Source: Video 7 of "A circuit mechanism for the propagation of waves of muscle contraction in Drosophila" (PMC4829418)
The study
The authors look for interneurons of the Drosophila larval ventral nerve cord (VNC) that take part in crawling, map their connections by electron microscopy, and image or manipulate their activity. GDLs are GABAergic interneurons, one pair in each abdominal segment.

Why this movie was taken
To perturb GDLs in only part of the VNC during peristalsis. The preparation is a semi-intact (dissected, pinned) third-instar larva, genotype GDL-GAL4>UAS-ChR2-T159C, so GDLs carry a light-activated channel; the driver also labels a few brain and subesophageal cells. Blue light (488 nm laser) is applied for a few seconds to two to three consecutive abdominal segments of the VNC. The view is greyscale, with no fluorescent marker of muscle described; body-wall movement is followed by changes in scattered light. The thick dark rods at the edges are probably pins. Single panel; the caption lists three examples (I-III), presumably shown in sequence. Recorded at 30 frames/s, played at double speed. Scale and the direction of the anterior end are not stated for the movie.

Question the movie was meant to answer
Does local light activation of GDLs alter body-wall muscle movement during peristalsis, and if so where and when relative to the light?

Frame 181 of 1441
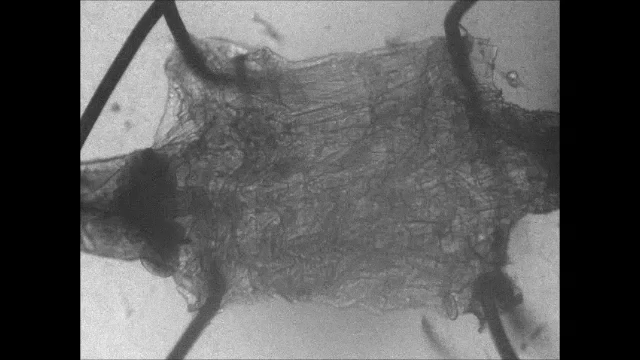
The system is a crawling circuit still wired to its muscles: a larva opened and pinned flat, with segmentally repeated body-wall muscles driven by motor neurons in the ventral nerve cord. In crawling larvae, each segment shortens and relaxes in turn, and forward waves travel from tail to head. The same study's wiring and imaging work indicates that the excitatory premotor neuron A27h drives motor neurons in its own segment and excites GDL in the next segment forward, where GDL inhibits A27h. This arrangement probably holds back contraction ahead of the wave until its turn. Here GDLs carry ChR2, and the title marks the larva ATR+, probably meaning it was given the retinal the channel needs. Blue light on two to three cord segments should depolarize GDLs and release GABA there, testing whether local inhibition stalls the wave. The title of this first example states the authors' result in advance: stimulation made peristaltic waves disappear.

At this moment the body wall is held under tension between the pins, with longitudinal fibres, probably muscle, running along it. The folds beside the dense, lobed mass at one narrow end are mildly crowded while the rest looks even, so this may be the tail of a passing wave, but one frame cannot separate that from slack. No light spot is evident, so GDLs are probably not being driven. The mass may include the brain or mouthparts, which would make that end the head, but this frame does not settle it.

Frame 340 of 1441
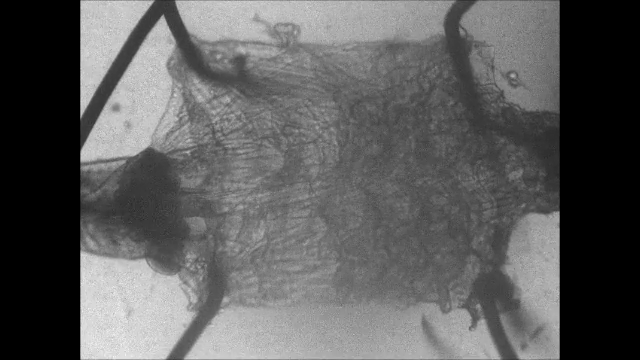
The motor circuit is driving repeated peristalsis, and the body wall alternates between shortening at one end and at the other. Segments in the half away from the lobed mass first bunch into denser tissue while those near the mass are drawn out. The bunching then appears near the mass as the far half lengthens, so this wave probably runs toward the mass: forward, if that end is the head. After a more even phase, the far half shortens again.

This second contraction behaves differently. Its leading border sits near mid-body and the bunching deepens there, with the body wall almost still for about ten frames, whereas over a similar interval the first had already moved on. Ahead of it, fibres lie straight, probably stretched passively by their shortened neighbours. No light spot is seen at any point, so ChR2-driven GDLs are not needed to explain the delay: successive natural waves probably differ in how long they wait before leaving the posterior segments, whether for central drive or for muscle force to build up.

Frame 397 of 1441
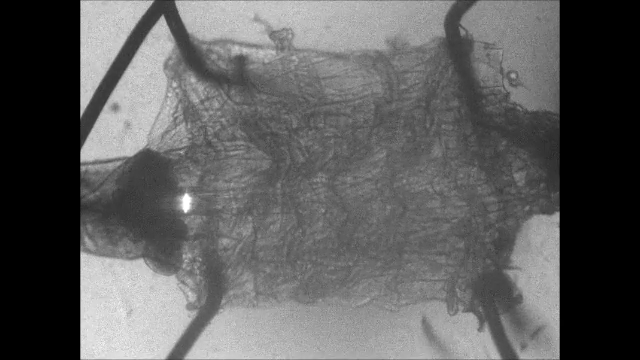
The forward wave loses its drive before reaching the segments nearest the mass, just after GDLs are illuminated. Before the light, the contraction travels from the far half into mid-body while the segments behind it re-lengthen. The spot then appears on tissue beside the mass, where fine strands, probably segmental nerves, run back along the midline, and slides slowly backward along them by less than its own width, so the lit stretch of cord is probably being scanned. The cord therefore probably lies there, which supports this being the head end. Within a few frames the shortening at the wave's front slows sharply; the contracted band creeps forward a little, then loosens nearly in place, while the fibres ahead stay straight. The earlier wave had bunched this region.

ChR2-driven GDLs probably release GABA onto A27h in the lit segments, removing excitation from motor neurons needed for the next step. Muscles already shortened then relax as their own drive ends. Before the interval closes, with the spot still present, the hindmost segments start to shorten again, so the whole cord is not silenced. A spontaneous failure, or a response to blue light itself, remains possible from one trial.

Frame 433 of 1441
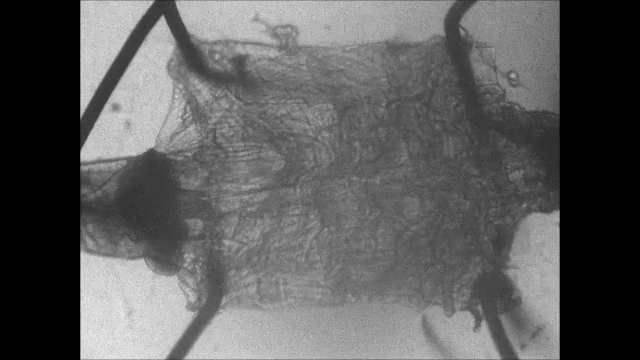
The larva's posterior segments go on shortening while those nearest the presumed head stay relaxed, so the pattern generator has started another forward wave despite the block further forward. The remnant of the failed contraction fades without bunching the segments ahead of it. The far half becomes progressively denser up to mid-body, and the folds in the near half and the lobed mass are drawn slightly backward, as if the shortened posterior muscles were pulling on slack anterior ones.

The light spot goes off as the interval begins, leaves the cord dark through most of the build-up, then returns for only about ten frames at the place where the first illumination had started. Posterior shortening was already under way before the first light ended and is not reversed by the second, which argues against a body-wide shutdown. The larval cord is compact, so its lit segments probably supply muscles well behind the spot through long nerves, and the hindmost muscles by motor neurons nearer the cord's rear. GABA released at the lit segments would then leave posterior A27h and motor neurons free to fire. Whether this new wave crosses the region of failure is not yet visible.

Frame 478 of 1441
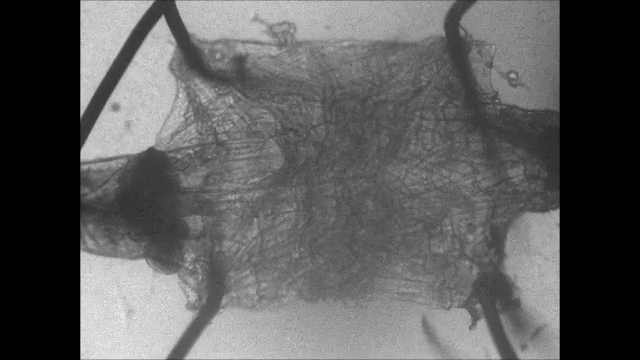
The new forward wave is now travelling as a true peristaltic band, with its rear segments relaxing while it advances. At first the posterior half stays shortened and its leading border barely leaves mid-body. Then, over the second half of the interval, the hindmost segments re-lengthen, their mesh of fibres opening out and straightening, while the dense band narrows and shifts forward through mid-body. Motor drive is therefore probably ending posteriorly as A27h and motor neurons in the next segments forward are recruited.

No light spot is evident now, so the GDLs are probably no longer being driven artificially, and their natural, timed inhibition could let the wave pass. The hesitation before it moved need not be residual GABA, because the earlier wave also paused near mid-body before any visible light. Segments nearest the presumed head remain stretched, so the band is only approaching the region where the last wave failed; recovery of propagation there is not yet shown.

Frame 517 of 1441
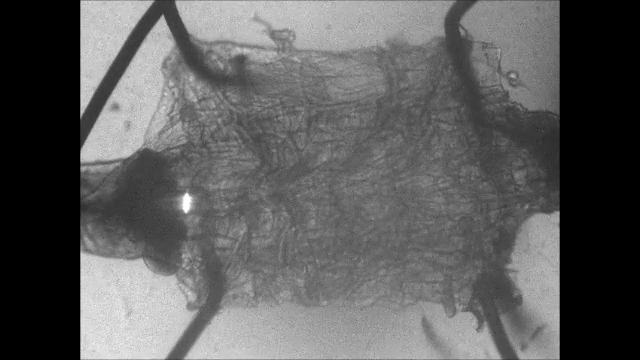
The forward wave fails again after GDLs are lit, short of the foremost segments but a little further forward than the previous one. The light returns while the band is in mid-body and stays on to the end. For about 25 frames the band keeps moving forward, its leading border still dense and sharply folded, and the segment just ahead of the last failure shortens too. It then loosens, while the foremost segments beside the mass scarcely shorten and the anterior edge slides back toward the head as the pull on it eases. By the end the body wall is more even, with faint wrinkles near the front, which may be passive slack or weak contraction.

Repetition strengthens the case that GABA from GDLs keeps A27h from recruiting the next motor neurons. Because the cord is compact and the spot moves slowly back along it, the lag may be the time the wave took to reach segments under strong inhibition; muscles already committed to contracting would add to it. A light response without ChR2 is still not excluded. While the spot is still on, the posterior segments have already begun to shorten again, as they did during the first failure.

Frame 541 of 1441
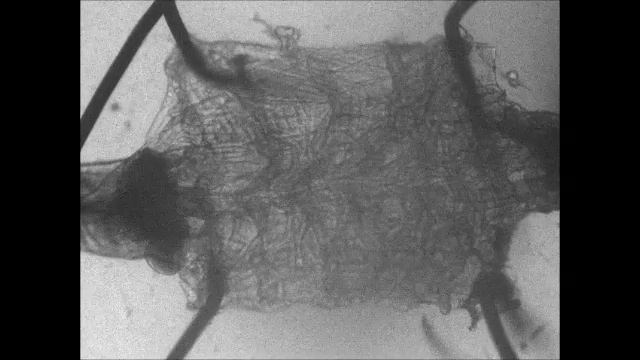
The new forward cycle, begun before the light went off, builds up: posterior segments continue to shorten after the second wave failed. The tissue in the posterior half gradually thickens and crowds up to mid-body. The anterior segments are drawn backward and lengthen, their faint wrinkles opening into straighter, more widely spaced fibres. Those wrinkles were therefore probably partly passive slack. The posterior A27h and motor neurons evidently remain excitable, which again argues for a block of propagation rather than silencing of the whole cord.

The light spot disappears early, while this shortening builds, then returns only briefly near the end. It comes back to the place where each earlier illumination began, before its slow backward slide, so the same cord segments are probably addressed each time. The posterior contraction holds through that flash, but it is too short, and the wave's front too far back, to test the block.

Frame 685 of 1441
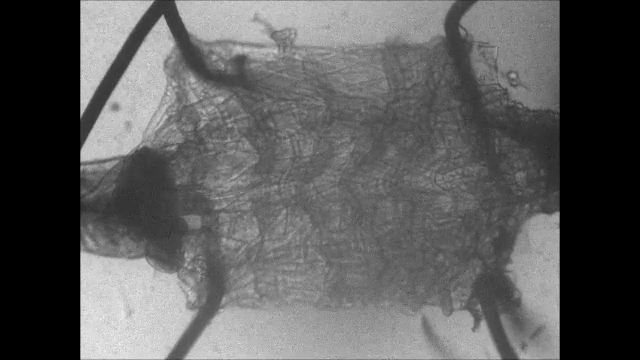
The circuit now completes a forward wave with no light spot evident, so the block is reversible and the anterior segments can still be recruited. The posterior half first stays shortened and nearly still for about 40 frames, its leading border near mid-body and the fibres ahead pulled straight. The band then crosses mid-body quickly while posterior tissue re-lengthens into straighter fibres. The segments beside the presumed head crowd together, their pale areas between fibres shrinking and their folds tightening, and then stretch out again.

A27h and motor neurons there therefore probably recovered once ChR2-driven GABA release ended, leaving GDLs to their natural timing. Muscle fatigue or damaged anterior nerves now explain the two failures poorly, although a response to blue light itself remains possible. The hold before the advance is longer than the one seen before any light and comes just after a brief flash, so it may be natural variation or a short after-effect. What accompanies sustained light is not a hold but failure to finish.

By the end, posterior tissue is denser again while anterior segments lengthen, probably the start of another cycle.

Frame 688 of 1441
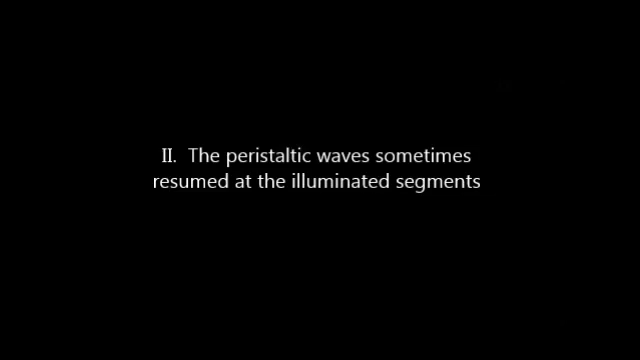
The larva's motor system shows nothing new here: the first example ends and a title introduces the second, so the cycle that seemed to be starting posteriorly is cut off and its fate is unknown. The authors state that waves "sometimes resumed at the illuminated segments", which is their summary and not yet something seen in this movie.

The claim describes a different outcome from the two failures so far, where the band loosened in place and the next shortening began again in the posterior segments. Resuming at the arrest point would mean the circuit keeps some trace of the wave's position while GDLs inhibit A27h. Persistent excitation in segments just behind the block, parallel premotor pathways or sensory feedback from shortened muscle could probably provide it, with propagation restarting as GABA release falls. The title does not say whether resumption occurs during or after the light, so that timing is what to watch.

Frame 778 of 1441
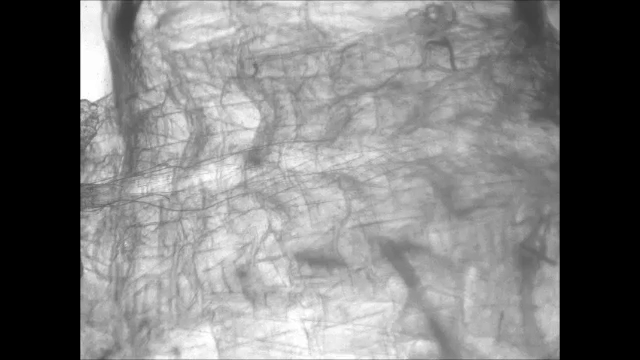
The second example shows the long wiring between cord and muscle: fine strands, probably segmental nerves, leave a dense bundle at one end of the field and fan out over several body-wall segments. The bundle may be the hind tip of the ventral nerve cord or the nerves just behind it, so the head probably lies beyond that end. This layout supports my earlier point that lighting a small part of the cord can affect muscles some distance away.

The segments near the bundle look open, with pale areas between transverse folds, whereas tissue at the far end is denser and less distinct. That could be posterior shortening at the start of a forward wave, but thicker or out-of-focus tissue would look alike. No light spot is evident, so GDLs are probably not being driven artificially. With only a title before this view, neither a wave nor its resumption has yet been shown here.

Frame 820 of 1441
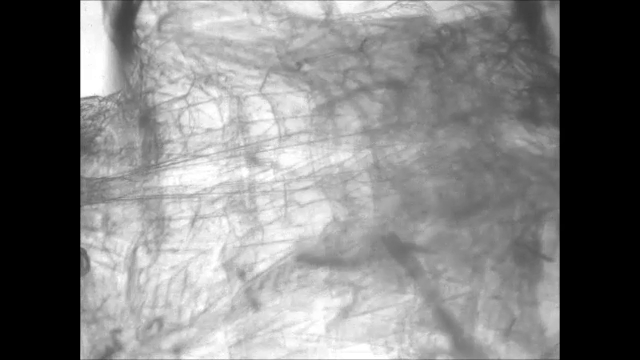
The larva's motor circuit starts a forward wave in this second example: the segments far from the nerve bundle, presumably posterior, contract strongly after a quiet spell. For a little over a third of the interval the body wall barely moves. The far tissue then darkens and crowds together quickly, with its front reaching about mid-body. Several segments end up shortened at once, so their A27h and motor neurons are probably active in overlapping windows rather than strictly one after another.

The segments nearer the bundle behave as passive partners. They are drawn backward, their folds flatten, and the wavy segmental nerves pull straight, which suggests that slack in the nerves accommodates body-wall movement during crawling.

No light spot is evident, so this is probably a spontaneous start and a baseline for testing GDL activation. The mild density I noted at the far end was probably mostly resting or thicker tissue, since real shortening there looks far denser.

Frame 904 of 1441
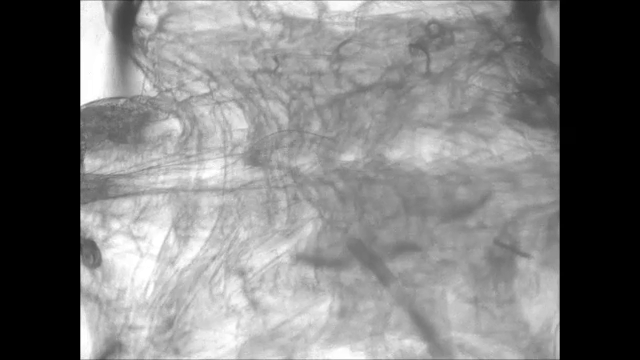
The forward wave stops when GDLs are lit, but this time its muscles hold their contraction. Before the light, the band moves through mid-body and the hindmost tissue begins to thin out. The spot then appears on the dense bundle at the edge, which makes the bundle more likely to be the cord itself than nerves behind it. While the spot is visible, the folds at the wave's front barely shift and the tissue behind them stays dense, with only a slight creep.

GABA from GDLs probably stops A27h from recruiting the next segment, while motor neurons just behind the block keep firing. Ending a segment's contraction may therefore depend partly on handing activity forward.

Once the spot disappears, the front moves on from where it stopped, crowding the next folds toward the head with no fresh posterior contraction. This looks like the start of the resumption the title describes, occurring after rather than during the light, although completion is not yet shown.

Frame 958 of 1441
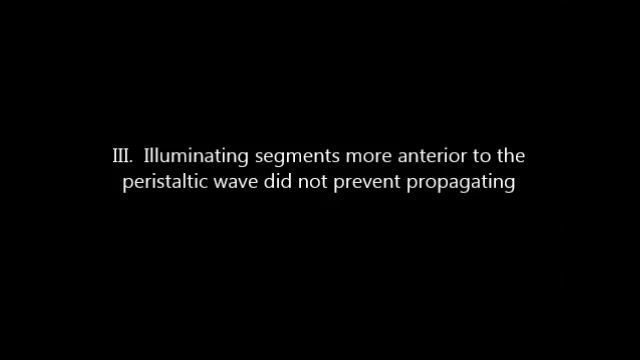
The halted wave completes its passage through the visible segments: the circuit resumes from where it was arrested and carries contraction forward without a new posterior start. The front crowds successive folds toward the cord, and the segmental nerves there buckle as the muscles beneath them shorten. Posterior tissue thins and reopens behind the band, so the contraction held during the light ends once activity is passed on, as I suggested. A27h near the block probably stayed active, or was quickly re-excited, as GDL-released GABA fell.

The light spot reappears at the edge of the cord only after the band has reached the segments beside it. Those segments then relax and the nerves straighten, which could be normal wave completion or an effect of renewed GDL activation.

A title now introduces the third example, where the authors say that lighting segments further ahead did not prevent propagation. If so, GDL inhibition acts locally, and a general response to blue light becomes less likely.

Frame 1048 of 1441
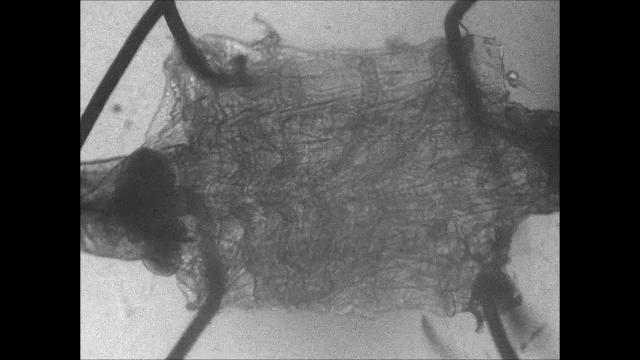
The third example begins with the motor circuit at an unclear point in its cycle. Longitudinal fibres, probably muscle, lie fairly straight through mid-body, while the tissue nearer the dense lobed mass is more crowded and folded. That could be the end of a forward wave or passive slack, as in the first example. No light spot is evident, so GDLs are probably not being driven artificially. The layout resembles the first example, so the mass probably again marks the head end.

The title's claim sets up a control for place. If GDLs inhibit A27h mainly in or near their own segments, GABA released well ahead of the wave should leave the next recruitment step intact, whereas a general response to blue light should stop the wave anyway. Passage would be most informative if the band advances while the light is on. If the light ends before the band reaches the lit segments, their A27h could already have recovered.

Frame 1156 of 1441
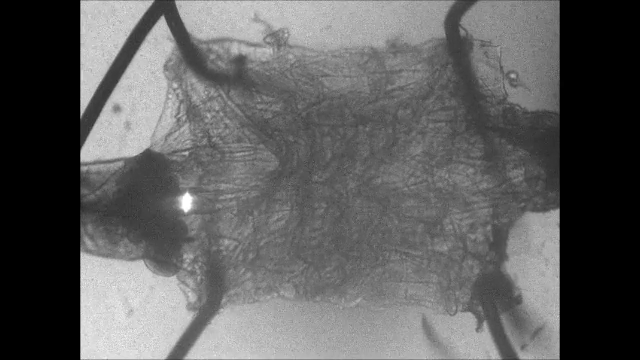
The circuit launches a new forward wave and moves it through mid-body while GDLs are lit, so their activation does not shut down the motor programme. The light spot appears beside the presumed head as the previous wave ends there: the anterior folds had just crowded more tightly, then opened into stretched fibres. The crowding I left uncertain earlier was therefore probably active contraction rather than slack. The light then stays on, and posterior segments begin to shorten within a few frames of its onset. They shorten up to mid-body, the front slows briefly, and the band shifts forward as the hindmost tissue re-lengthens, at a speed within the range of the unlit waves.

The spot occupies the same place as in the first example and slides slowly backward in the same way. What makes it lie 'more anterior' is therefore the position of the wave, which here starts far behind. By the end the front has come only about as far as it had in the first example when the light came on. A27h and motor neurons behind that point are probably outside the reach of GABA released by the lit GDLs, which favours local inhibition over a general arrest by blue light. Because the light began before this wave, faded ChR2 currents or a faded response to light onset could also explain it. Segments nearest the head remain stretched; passage through them is not yet shown.

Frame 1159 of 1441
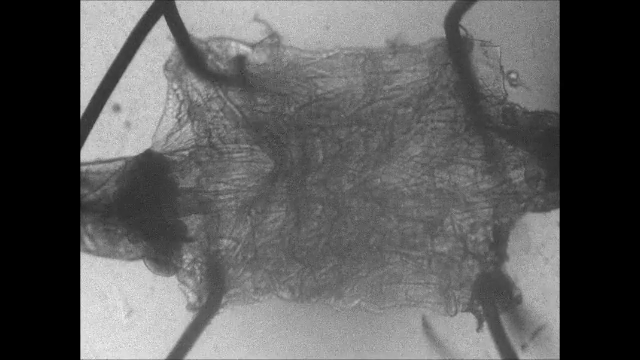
The forward wave is still moving as the light spot disappears: the front of contracted muscle edges a little further toward the presumed head, shortening the stretch of straight fibres ahead of it, while posterior tissue opens slightly. Motor drive is probably still being handed forward through mid-body.

The interval is a fraction of a second, so this small step probably continues the advance that began under the light, rather than being a release from inhibition. Muscle force lags motor neuron firing, and GABA effects would take time to fade after ChR2 closes. It therefore adds modest support for passage through segments outside the reach of the lit GDLs.

The spot has flickered before, so this may be a gap rather than the end of stimulation. If it is the end, the band has not yet reached the anterior segments, and their later contraction would not show that a wave can cross segments whose GDLs are active.

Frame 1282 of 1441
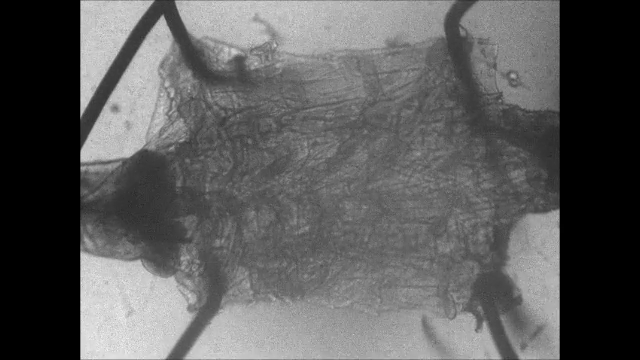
The circuit carries the forward wave through its last visible segments, then generates and completes another. Soon after the light spot disappears, the segments beside the presumed head crowd into tight folds while mid-body tissue thins. They then stretch as posterior segments shorten, and the next band narrows, crosses mid-body and crowds the same anterior folds. A27h and motor neurons along this path are therefore probably being recruited in order, each segment releasing its muscles as activity passes forward.

The first wave finishes without returning to the tail or visibly stalling, so GDL activation further ahead probably left its drive intact. No spot is evident during either anterior passage, though, so neither shows that a wave can cross segments whose GDLs are being driven. The strongest evidence for local action remains the advance through mid-body under light. The second wave, similar in form and probably unstimulated, serves mainly as a baseline, showing that the pattern generator and anterior muscles still work normally after stimulation.

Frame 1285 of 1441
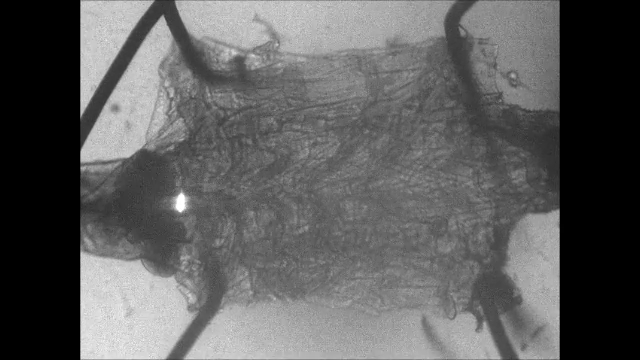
GDLs in the lit part of the cord are probably being driven again, just as the forward wave finishes in the anterior segments. The light spot returns beside the lobed mass, while the folds there remain crowded or only begin to loosen and mid-body and posterior tissue barely changes. Within this fraction of a second, ChR2 could already be depolarizing GDLs, but muscle tension would lag any effect of GABA on A27h and motor neurons. Any slight loosening is therefore more likely normal relaxation at the end of the wave than a response to light.

The timing resembles the earlier trial in this example, where light also came on around the end of a wave and the next one advanced through mid-body. A posterior start and mid-body advance while the spot persists would repeat that result and strengthen the case for local inhibition. Passage through the anterior segments under light is still the missing test.

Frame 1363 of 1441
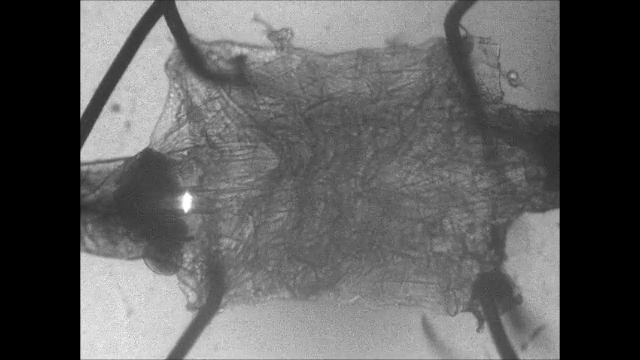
The circuit starts and carries another forward wave through mid-body while GDLs are probably being driven, repeating the earlier result. The light spot is present throughout, at the same place on the cord as before. The anterior folds first open into straight, stretched fibres as the previous wave ends, and posterior segments shorten from almost the moment the light is on, again as in the earlier trial. The front then slows near mid-body, before the hindmost tissue re-lengthens and the dense band moves forward, somewhat more slowly than in unlit waves. Fibres in one segment that had been stretched ahead of it are now crowded into folds.

That segment's change from stretched to shortened under light suggests that A27h and motor neurons can still be recruited outside the reach of the lit GDLs, and a general arrest by blue light fits poorly. ChR2 currents could still have declined, since light again preceded the wave. The prompt posterior start may be chance, the normal follow-on from a finished wave, or a response to light.

The front has again come only about as far as it stood when light arrived in the first example. The foremost segments remain stretched. Whether the wave stops there, where GABA release may act, is not yet shown.

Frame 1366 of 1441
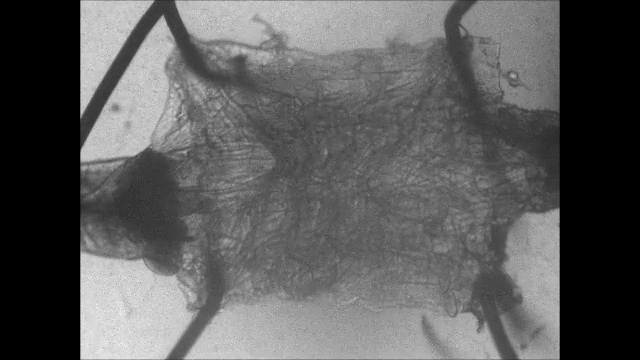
The forward wave is still advancing as the light spot disappears. The contracted band edges slightly closer to the presumed head, the tissue just behind its front becomes denser, and fibres behind it open a little. Motor neurons at the front are probably still being recruited while those further back are ending their drive.

The whole interval is a fraction of a second. ChR2 closure, the fading of GABA's effect and the build-up of muscle force would together probably take longer, so this small step most likely continues drive set up under the light and is not a release from inhibition. It matches the earlier trial in this example, where the light also disappeared with the band still moving.

The fibres between the band and the lobed mass remain straight and stretched. If the spot stays off, the band will reach those segments with their GDLs no longer driven, so this trial too would leave passage through the lit region untested.

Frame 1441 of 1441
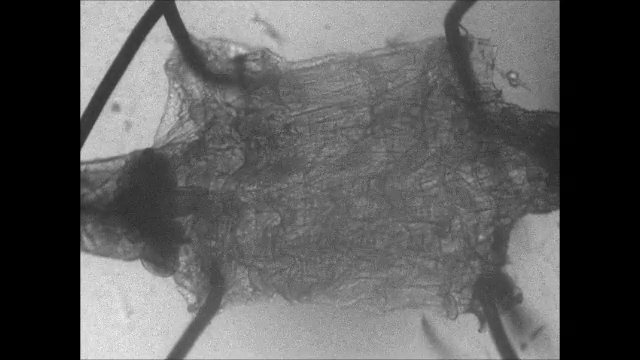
The circuit carries this wave to the foremost segments with no light spot evident, so they can still contract after stimulation. The straight fibres beside the presumed head quickly crowd into folds while mid-body muscles re-lengthen behind the band. As in the earlier trial, this does not test passage through segments whose GDLs are being driven.

What follows is less typical. The foremost segments reopen while the tissue just behind them becomes dense, mainly on one flank, and this dense patch shifts away from the head for some 30 frames while most mid-body fibres stay straight. It then reverses: in the last frames the foremost folds tighten again and the tissue behind them lengthens. A short, one-sided backward contraction that gives way to a forward one would fit, as would asymmetric anterior bending of the kind larvae use to turn; the movie ends before this is clear.

In the first and third examples the light falls on the same place on the cord. Waves fail when it comes on with the front already near mid-body, yet start and advance up to about that position when it is on beforehand, and finish once it is off. In the second example the wave pauses under light. That supports local GDL inhibition, probably through A27h, although A27h activity is not measured and no ChR2-free control is shown.

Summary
Crawling motor circuits in the ventral nerve cord contract body-wall segments in sequence, passing activity from tail to presumed head. Known wiring suggests that A27h excites motor neurons and the next GDL forward, while GDL inhibits A27h.

Times are frame numbers. In example I an unlit wave passes, then two fail under light. With light on at 364-397 the front stalls almost at once; with light on at 481-517 it runs on for about 25 frames, one segment further, before loosening. Posterior segments begin to shorten again under both lights (about 388 and 502), and an unlit wave completes by 685. In example II, a wave starts by 820, stops within about ten frames of light onset (841-892) with its muscles still shortened, moves on almost as soon as the light goes off, and finishes by 958. In example III, waves start and advance through mid-body under continuous light (1078-1156, 1285-1363), then reach the foremost segments after it goes off. Matching pins and tissue suggest that I and III are the same preparation.

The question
The movie answers partly: yes, local light changes wave movement, and what matters is where the wave is when the light is on. The spot occupies the same place on the cord in I and III. When it came on with the front already near mid-body, both waves failed. When it was on beforehand, both waves started and travelled up to about that position at speeds near or slightly below those of unlit waves, then finished in the dark. In II, light arrested the front and it resumed from there. This supports local GDL inhibition and argues against general shutdown by blue light. Other work describes waves halted by activating GDLs in two to three mid-abdominal segments (PMC12088524).

Example III does not show that waves cross the region where they failed in I, because the light went off as the front reached it. Light also preceded those waves, so ChR2 currents may have faded. The lit segments cannot be identified precisely, trials are few, and no ChR2-free control is shown.

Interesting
1. Arrested muscles loosen in example I but stay shortened in II, then relax as the wave moves on. Relaxation may depend partly on handing activity forward. Silencing motor neurons directly also halts waves, which then resume from the halted position (PMC3247229), so motor output or feedback may help hold the wave's place. Confidence is low, with few trials and probably different preparations. Record motor neurons behind the block while varying the lit segment and duration.

2. Fronts wait near mid-body for different times. Unlit waves vary from no clear hold (first wave; about 1192-1272) to about ten still frames (around 325-335). The two longest holds (about 424-450, 540-580) overlap or follow brief flashes (421-430, 538). The variation is clear; its cause is not. It could be natural timing, an after-effect of GDL drive, or slow force build-up in pinned tissue. Compare random brief flashes with none, with light-only controls.

3. Posterior segments shorten again while the light that accompanied failure is still on, so a new cycle need not wait for the previous wave to reach the head. Intervals between posterior starts were 111-114 frames around failed waves and about 85-156 around completed ones, so failure did not clearly change cycle timing. In III, posterior shortening began within a few frames of light onset twice, which may be chance. Confidence is moderate for the restart, low for the timing. Vary light onset across the cycle, and repeat with sensory feedback silenced.

